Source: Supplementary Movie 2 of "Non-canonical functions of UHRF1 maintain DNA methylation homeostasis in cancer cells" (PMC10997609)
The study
The authors tag the endogenous DNA methylation maintenance proteins UHRF1 and DNMT1 with auxin-inducible degrons in human colorectal cancer cells, so that each protein can be removed quickly, and ask how each contributes to DNA methylation.

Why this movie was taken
It is part of checking the tagged lines before any depletion. The cells are live HCT116 carrying both tags: UHRF1 fused at its C-terminus to mAID and mClover, and DNMT1 fused at its N-terminus to mAID and mRuby2. Only the mRuby2 (DNMT1) signal is shown, in grey on black; brighter means more tagged DNMT1. Companion movies show UHRF1 alone and both channels together. No auxin is mentioned for this movie. Single panel, spinning disk confocal, 60x oil objective, stacks of about 45 µm in 3 µm steps, deconvolved; how each stack was turned into one image is not stated. One frame every 10 min for 20 h, 121 frames. No clock or scale bar.

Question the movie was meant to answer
Where is tagged DNMT1 in living cells, and does its distribution change over time?

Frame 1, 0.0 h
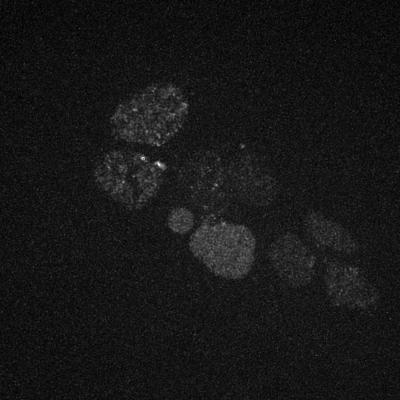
These HCT116 cells carry DNMT1 made from its own gene and fused to mRuby2, so the signal reports where the maintenance methyltransferase is and roughly how much there is. When DNA is copied, each new strand starts out unmethylated. From other work, UHRF1 recognises the hemimethylated sites and ubiquitinates PAF15, mainly in early S phase, and histone H3, mainly in late S, which recruits DNMT1 (PMC7060239), while PCNA tethers DNMT1 to replication sites. DNMT1 should therefore redistribute through the cell cycle, and this movie tests whether the doubly tagged protein still does so before any depletion.

At the start, DNMT1 is concentrated in about eight nuclei of a small colony, which are not in step. The two upper-left nuclei hold it in many fine grains with darker gaps, as expected for S-phase replication foci, though no replication marker is shown. The brightest large body, in the middle of the colony, holds it evenly. The companion UHRF1 movie shows the same body as a sharply bounded, lobed interphase nucleus, so this cell is probably outside S phase. A small, smooth sphere beside it also carries UHRF1 and is probably a micronucleus or detached lobe. The fainter nuclei probably contain less DNMT1, perhaps in G1, but may lie at another depth. Two intense spots at the edge of the lower granular nucleus could be heterochromatin foci or aggregates outside it.

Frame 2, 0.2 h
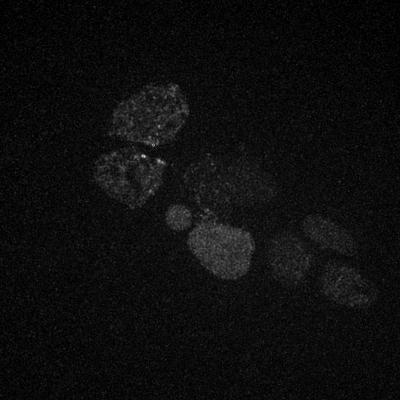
DNMT1 keeps essentially the same distribution in every cell over these ten minutes, as expected if each cell remains in its cell-cycle stage, since S phase lasts hours. The two granular nuclei still hold the enzyme in fine grains around darker gaps, some probably nucleoli, which fits continued binding at replicating chromatin. Individual grains cannot be matched reliably: replication sites do turn over, but small movements between 3 µm optical steps would also change the pattern. The two intense spots stay at the edge of the lower granular nucleus but look weaker, and one interval cannot separate loss of DNMT1 from a focus change.

The large body stays evenly filled and keeps its broad, angular outline, without rounding up or dividing. This slightly favours an interphase nucleus with mostly unclustered DNMT1 over a mitotic cell, though ten minutes cannot settle it. The neighbouring sphere also remains smooth and separate, its identity still unclear.

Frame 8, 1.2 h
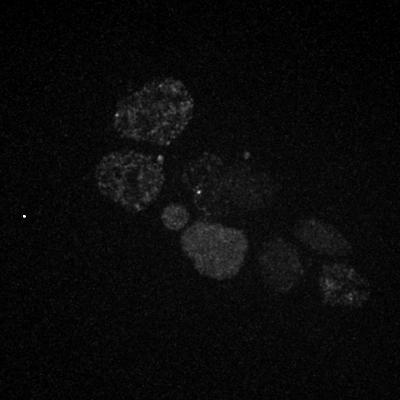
DNMT1 stays clustered in the two upper-left nuclei for the whole hour, in grains around darker gaps. This fits S phase continuing, since early and mid S-phase patterns typically last hours. The lower-right nucleus becomes patchier, with DNMT1 gathering into brighter clumps. It may be entering or advancing through S phase, although a focus shift could sharpen the pattern too.

The two intense spots at the lower granular nucleus now look less like replication foci. One fades, while the other lies at or just outside the nuclear edge, brightens, then dims. It also shows in the companion UHRF1 movie, so it is probably a cytoplasmic aggregate, a lysosome or autofluorescent material. Of the similar specks near the faint central nuclei, some lie between nuclei, but the brightest one at 1.2 h falls inside the lobed central nucleus and could be a chromatin focus.

The large body neither rounds up nor divides, and keeps DNMT1 spread evenly. The UHRF1 movie shows uneven, lobed interphase chromatin in the same body, so the lack of gaps here probably reflects DNMT1 spread freely through the nucleus rather than a mitotic or dying cell. The sphere keeps a similar even filling, as expected of a small nuclear body.

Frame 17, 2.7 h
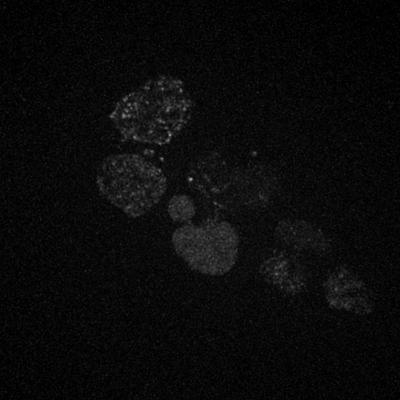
One cell in the lower-right group probably enters S phase here. Its nucleus held DNMT1 faintly and evenly until 1.3 h, then shows bright grains from 1.7 h that persist to 2.7 h. This fits DNMT1 moving from a diffuse pool onto newly active replication sites, although a depth change could contribute. Its elongated neighbour stays dim and mostly even, probably still in G1.

In the uppermost nucleus, DNMT1 gathers into sharper foci, many along the nuclear edge and around dark gaps. Mid-S replication often takes this pattern, so the cell may be progressing, but other work would place this change over hours. The nucleus below becomes more finely and evenly grained, with less distinct gaps; its stage is uncertain.

The specks between these two nuclei separate and shift within the gap, supporting cytoplasmic bodies rather than heterochromatin foci. The large body becomes indented but stays evenly filled and undivided at 2.7 h. The indentation fits the lobed nucleus that the companion UHRF1 movie shows, and even DNMT1 without replication foci fits a cell waiting outside S phase.

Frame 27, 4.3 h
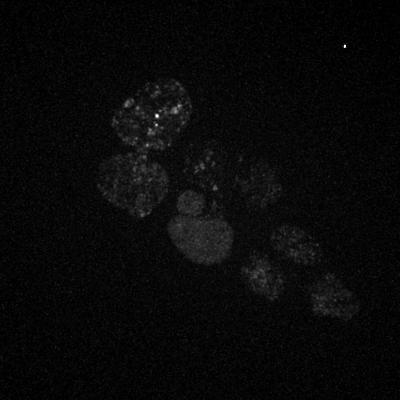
The uppermost cell is probably moving from mid into late S phase. At 2.7 h its DNMT1 sat in many small foci along the nuclear edge and around dark gaps. From about 3.5 h it gathers into fewer, larger clumps, clearest at 4.3 h. Late S looks like this in other work, when DNMT1 binds large blocks of late-replicating heterochromatin. One very bright spot appears at 3.5 h and holds a similar place in the nucleus; UHRF1 peaks there too in the companion movie, which favours chromatin, but an aggregate lying over it is possible.

The elongated lower-right cell, dim and even until 3.0 h, becomes grainy from about 3.2 h and stays so, which suggests it left G1 for S phase after its neighbour.

In the faint central nucleus, several foci cluster from about 3.0 h and lie inside the lobed outline that UHRF1 shows. They are probably late-replication foci, a stage ahead of the uppermost cell, though depth remains a concern.

The large body smooths its indentation but remains even and undivided.

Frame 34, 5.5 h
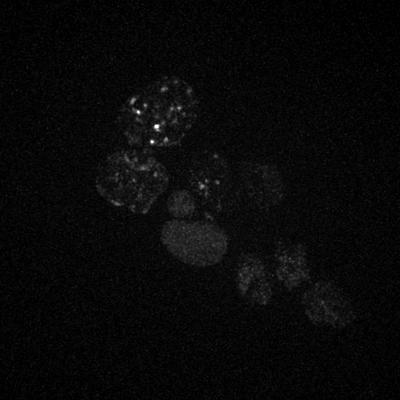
The uppermost cell continues into late S phase: its DNMT1 collects into fewer, brighter foci while the nucleoplasm between them darkens, clearest from 5.2 h. In other work, DNMT1 loads onto late-replicating heterochromatin in this way and can stay there into G2, so this pattern does not show when synthesis ends. The very bright spot I tracked from 3.5 h fades by 5.0 h, and other intense spots appear lower in the nucleus. These could be different domains loading DNMT1, nuclear rotation or depth changes, or a mobile aggregate.

The nucleus below, whose stage was uncertain, now probably enters mid S. Its even grain gives way by 5.3–5.5 h to DNMT1 lining the nuclear edge and dark gaps, as the uppermost nucleus did around 2.7 h.

The faint central nucleus keeps sparse foci within its outline, supporting late S. The lower-right trio stays finely grained, consistent with early S. The large body remains even and undivided.

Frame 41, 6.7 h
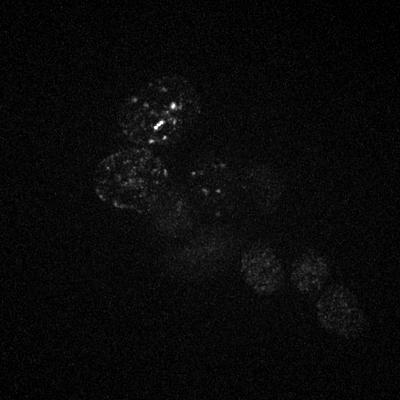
The cell in the middle of the colony enters mitosis and divides. Its large nucleus and the small sphere hold DNMT1 evenly until 5.8 h; by 6.0 h both outlines are gone, replaced by one broad, dim, rounded cloud. The nuclear envelope has broken down and DNMT1 spreads through the whole cell. About 70% of the cell's signal remains, so dilution rather than destruction accounts for most of the dimming. The companion UHRF1 movie shows chromosomes gathered at 6.2–6.3 h and separating at 6.5 h. UHRF1 is about 2.5 times brighter on them than beside them, whereas DNMT1 is at most 1.5 times brighter, so most DNMT1 is not held strongly on mitotic chromosomes. By 6.7 h the cloud resolves into two faint patches, the daughters.

The mother nucleus, even for at least 5.8 h beforehand, was therefore probably in G2, when DNMT1 no longer clusters at replication sites. The sphere, lost at the same moment, was probably its micronucleus or a nuclear lobe.

The uppermost nucleus keeps concentrating DNMT1 into fewer intense foci, including a short rod of merged spots, consistent with late S. The nucleus below stays granular with edge foci, and the lower-right trio finely grained.

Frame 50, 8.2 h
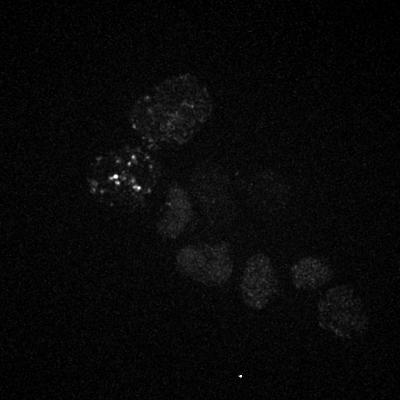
Two cells now occupy different parts of late S phase. The uppermost is finishing it: its clustering peaks near 6.3 h, its large foci fade from 7.0 h, the last intense one goes between 7.7 and 8.0 h, and by 8.2 h most DNMT1 fills the nucleoplasm, with several weak foci still at the edge and inside. The outline stays clear as the foci vanish, which favours DNMT1 leaving heterochromatin for a diffuse pool over a focus change, but S phase need not be over. The nucleus below enters late S, with edge foci giving way to fewer, brighter clumps from about 7.2 h and strongest near 8.2 h, so it repeats its neighbour's sequence roughly two to three hours later. The faint central nucleus also loses its foci, between about 6.8 and 8.0 h, and is probably entering G2, though it is dim enough for depth to matter.

The division is complete: two evenly filled nuclei stand where the patches were, sharpening between 7.0 and 7.7 h. Re-formed envelopes probably let the daughters import DNMT1, and its lack of foci fits early G1. The lower-right trio changes little.

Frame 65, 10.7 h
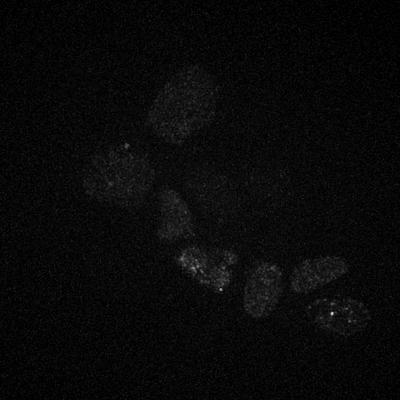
Both upper-left cells finish late S phase in this interval. The uppermost keeps scattered weak foci, some briefly brighter at 9.5–9.7 h, until its DNMT1 becomes nearly even at about 9.8 h. The cell below loses its large clumps from about 8.8 h, holds only two intense ones plus edge foci at 9.3–9.5 h, and by 10.3 h is nearly even, with one weak spot at its edge. DNMT1 has probably left replicated heterochromatin for a diffuse pool in G2. With a tagged PCNA in other work, the spread of nuclear intensities likewise peaks late in S and collapses at entry to G2 (PMC5464964).

The larger daughter probably enters S phase. Its DNMT1 is even through 9.8 h, then gathers into grains around darker gaps by 10.3 h and brightens by 10.7 h, just under four hours after its chromosomes separated, a short G1. Its smaller sister stays even, so the two are no longer in step.

The lowest of the trio gains a few bright foci by about 9.7 h that persist, fitting late S, while its two neighbours stay finely grained, almost even. A depth change could contribute.

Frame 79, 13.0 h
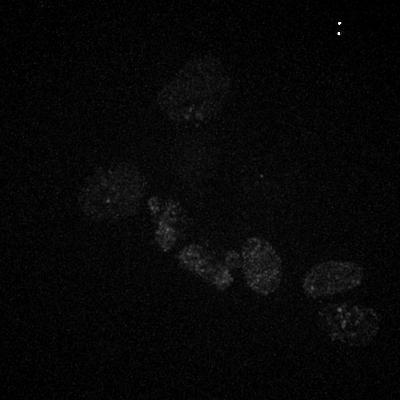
The smaller daughter now probably enters S phase. Its DNMT1 is still even at 11.0 h, but by 11.3–11.5 h it is gathered into bright grains that persist, about an hour after its sister made the same change. The sisters' G1 lengths therefore differ only modestly, nearly four and nearly five hours. A small lobe stands out at the smaller sister's far end from about 11.5 h; in the companion UHRF1 movie it is one lobe of a folded nucleus. The larger sister keeps a separate round body beside its nucleus, which carries UHRF1 and turns grainy with DNMT1 along with the main nucleus, so it is probably a micronucleus that can import both proteins and replicate. The mother also had such a body, so a nuclear-shape or segregation defect may have carried over. The larger sister's grains become finer and dimmer, consistent with S phase continuing.

The two upper-left cells remain undivided, with mostly diffuse DNMT1. The uppermost gains a few weak foci near its lower edge from about 11 h, still present at 13.0 h and inside the nucleus by its UHRF1 outline. These may be DNMT1 on heterochromatin in G2 or residual late replication.

The lowest of the trio keeps bright clumps, still fitting late S; its neighbours stay finely grained.

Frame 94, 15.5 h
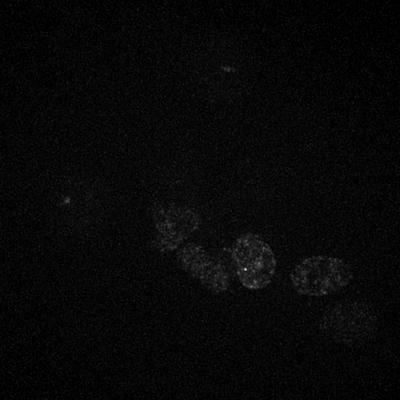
Three cells enter mitosis in this interval, and one of them divides. The faint central cell goes first: its dim DNMT1 outline is visible to 13.2 h and gone by 13.3 h, when the companion UHRF1 movie shows a rounded cell with condensing chromosomes, then two daughters by 14.5 h that DNMT1 barely reports. The uppermost nucleus holds mostly diffuse DNMT1 until 14.8 h and loses its outline by 15.0 h; the second does the same between 15.2 and 15.3 h. In both, UHRF1 shows rounding, so DNMT1 has dispersed as the envelope broke down. All three had lost their late-S foci about five hours or more earlier, which supports my G2 calls and makes these G2 phases fairly long. Neither upper cell shows daughters yet. The faint spot left in each may be an aggregate or retained DNMT1.

The lowest of the trio probably leaves late S phase: its bright foci last until 14.3 h, then thin, and by 15.5 h DNMT1 is dim and nearly even. Its neighbours coarsen, with DNMT1 along edges and around dark gaps by 15.0–15.5 h, suggesting mid S. Both looked finely grained from about 5.5 h, long for early S, so replication may be slow or I called S entry too early.

The sisters remain finely grained; their small lobes are hard to see in DNMT1, though UHRF1 still shows the larger sister's.

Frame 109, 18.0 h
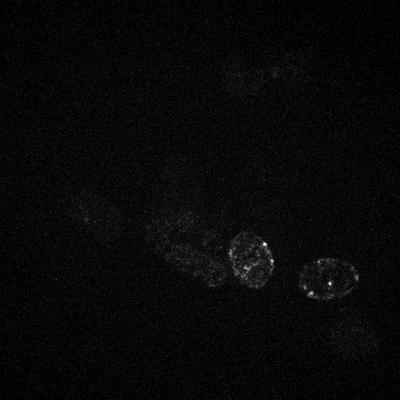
The two neighbours in the trio now probably pass from mid into late S phase, repeating the sequence of the upper-left cells. In the outer one, DNMT1 lines the nuclear edge by 16.7 h as the interior darkens, then gathers into a few intense foci from 17.2 h. The inner one gains bright edge foci by 17.2 h but keeps more grain between them. DNMT1 is probably loading onto late-replicating heterochromatin at the nuclear periphery and interior. Foci change position and brightness between frames, so loading may move between domains, though nuclear rotation contributes. Their lower neighbour keeps a small focus until 16.7 h, so its late S exit is gradual.

Both upper-left cells divide. In the companion UHRF1 movie the uppermost cell's chromosomes separate at 15.8 h and the second's at 16.0 h; DNMT1 shows two faint, rounded nuclei for the uppermost by 16.0–16.3 h and a barely visible pair for the second from 16.3 h. Little DNMT1 in early G1, depth or bleaching could explain the dimness. One daughter of the central cell reappears faintly beside the older sisters. The sisters fade and lose their grain, but small DNMT1 foci appear at the rim of the larger sister's micronucleus by 17.7 h, suggesting it is still replicating.

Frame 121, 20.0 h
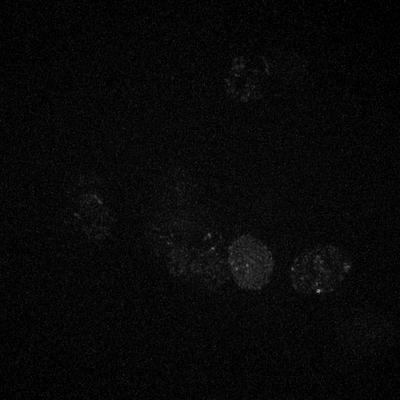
The inner neighbour of the trio now leaves late S phase, and quickly. Its DNMT1 lines the nuclear edge in bright foci until 19.3 h; by 19.7 h the interior has filled and few foci remain, and by 20.0 h the signal is nearly even within a sharp outline. That favours DNMT1 moving from heterochromatin into a diffuse pool, probably in early G2, over focus loss. It comes about 18 hours after its first grains, so its S phase seems slow. The outer cell concentrates DNMT1 into a few intense foci until about 19.5 h, then these weaken, so it is probably finishing too.

One uppermost daughter becomes grainy at about 19.2 h, roughly three hours after the division, suggesting another short G1; its sister stays dim. The second cell's overlapping daughters, leftmost, and one central daughter gain weak grains in the same ten minutes. They may all be entering S phase, but a small focus change could have revealed them together. The larger sister's micronucleus is rimmed by DNMT1 foci and holds a few bright ones to the end, while the main nucleus is nearly even, so it may be replicating later than the rest of the genome, as micronuclei do in other work (PMC8080619).

Overall, tagged DNMT1 still redistributes in a repeated sequence consistent with the cell cycle.

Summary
DNMT1 copies methylation onto newly made DNA. From other work, UHRF1 and PCNA bring it to replicating chromatin, so its position should follow the cell cycle. Several unsynchronised cells here fit that. The uppermost nucleus held DNMT1 in fine grains at 0 h, at its edge and around dark gaps by 2.7 h, and in a few large foci by 4.3–6.7 h, suggesting early or mid to late S phase. Most foci were gone by 8.2 h and DNMT1 was nearly even by 9.8 h, probably in G2. The cell below followed about two hours later. Four cells divided: the middle one, evenly filled at first, dispersed its DNMT1 at 6.0 h, the faint central one at 13.3 h, and the two upper-left cells at 15.0 and 15.3 h; the companion UHRF1 movie confirms each. The middle cell's daughters were even at first, then grainy by 10.3 and 11.5 h, probably entering S phase. Two lower-right cells reached late S patterns by about 17 h; one was nearly even at 20.0 h.

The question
Tagged DNMT1 is mainly nuclear in interphase, and its distribution changes repeatedly: even, grainy, edge-lined, a few large foci, then even again. At mitosis it disperses through the cell, with at most a slight excess on chromosomes up to their separation (up to 1.5 times, against about 2.5 for UHRF1). The movie shows this clearly in the uppermost nucleus at 0, 2.7, 6.7 and 9.8 h, and in the middle cell from 5.8 to 7.7 h. It answers the cell-cycle meaning only partly: divisions are certain, but no replication or DNA marker is shown, the other phases are inferred, and depth and probable bleaching limit comparisons of amount. Without untagged DNMT1 or a methylation readout, it cannot show that the tag leaves function intact.

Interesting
First, all four dividing cells kept mostly diffuse DNMT1 for about five hours or more before mitosis, while the daughters whose G1 can be timed turned grainy within about three to five hours. One trio cell took about 18 hours from first grains to even DNMT1. S and G2 may be stretched, perhaps by light or replication stress. Confidence is moderate for the timings and low for the cause; PCNA imaging, EdU pulses and lower light exposure would test it.

Second, a small body beside the middle nucleus was lost at mitosis, and one daughter kept another. That one carries UHRF1 and DNMT1, turned grainy with its nucleus, and was rimmed by DNMT1 foci from about 17.7 h while the main nucleus was nearly even. It is probably a micronucleus that replicates late. I am confident it is nuclear, less so about its replication; DNA, lamin and EdU labelling would help.

Third, late S foci differ greatly in intensity, including a rod at 6.7 h. The strongest lie inside the nucleus and coincide with UHRF1 peaks, so one large satellite block may load extra DNMT1. Specks between nuclei also carry both signals, so an aggregate is not excluded and confidence is moderate to low. Satellite labelling with dCas9, plus photobleaching recovery, could distinguish them.

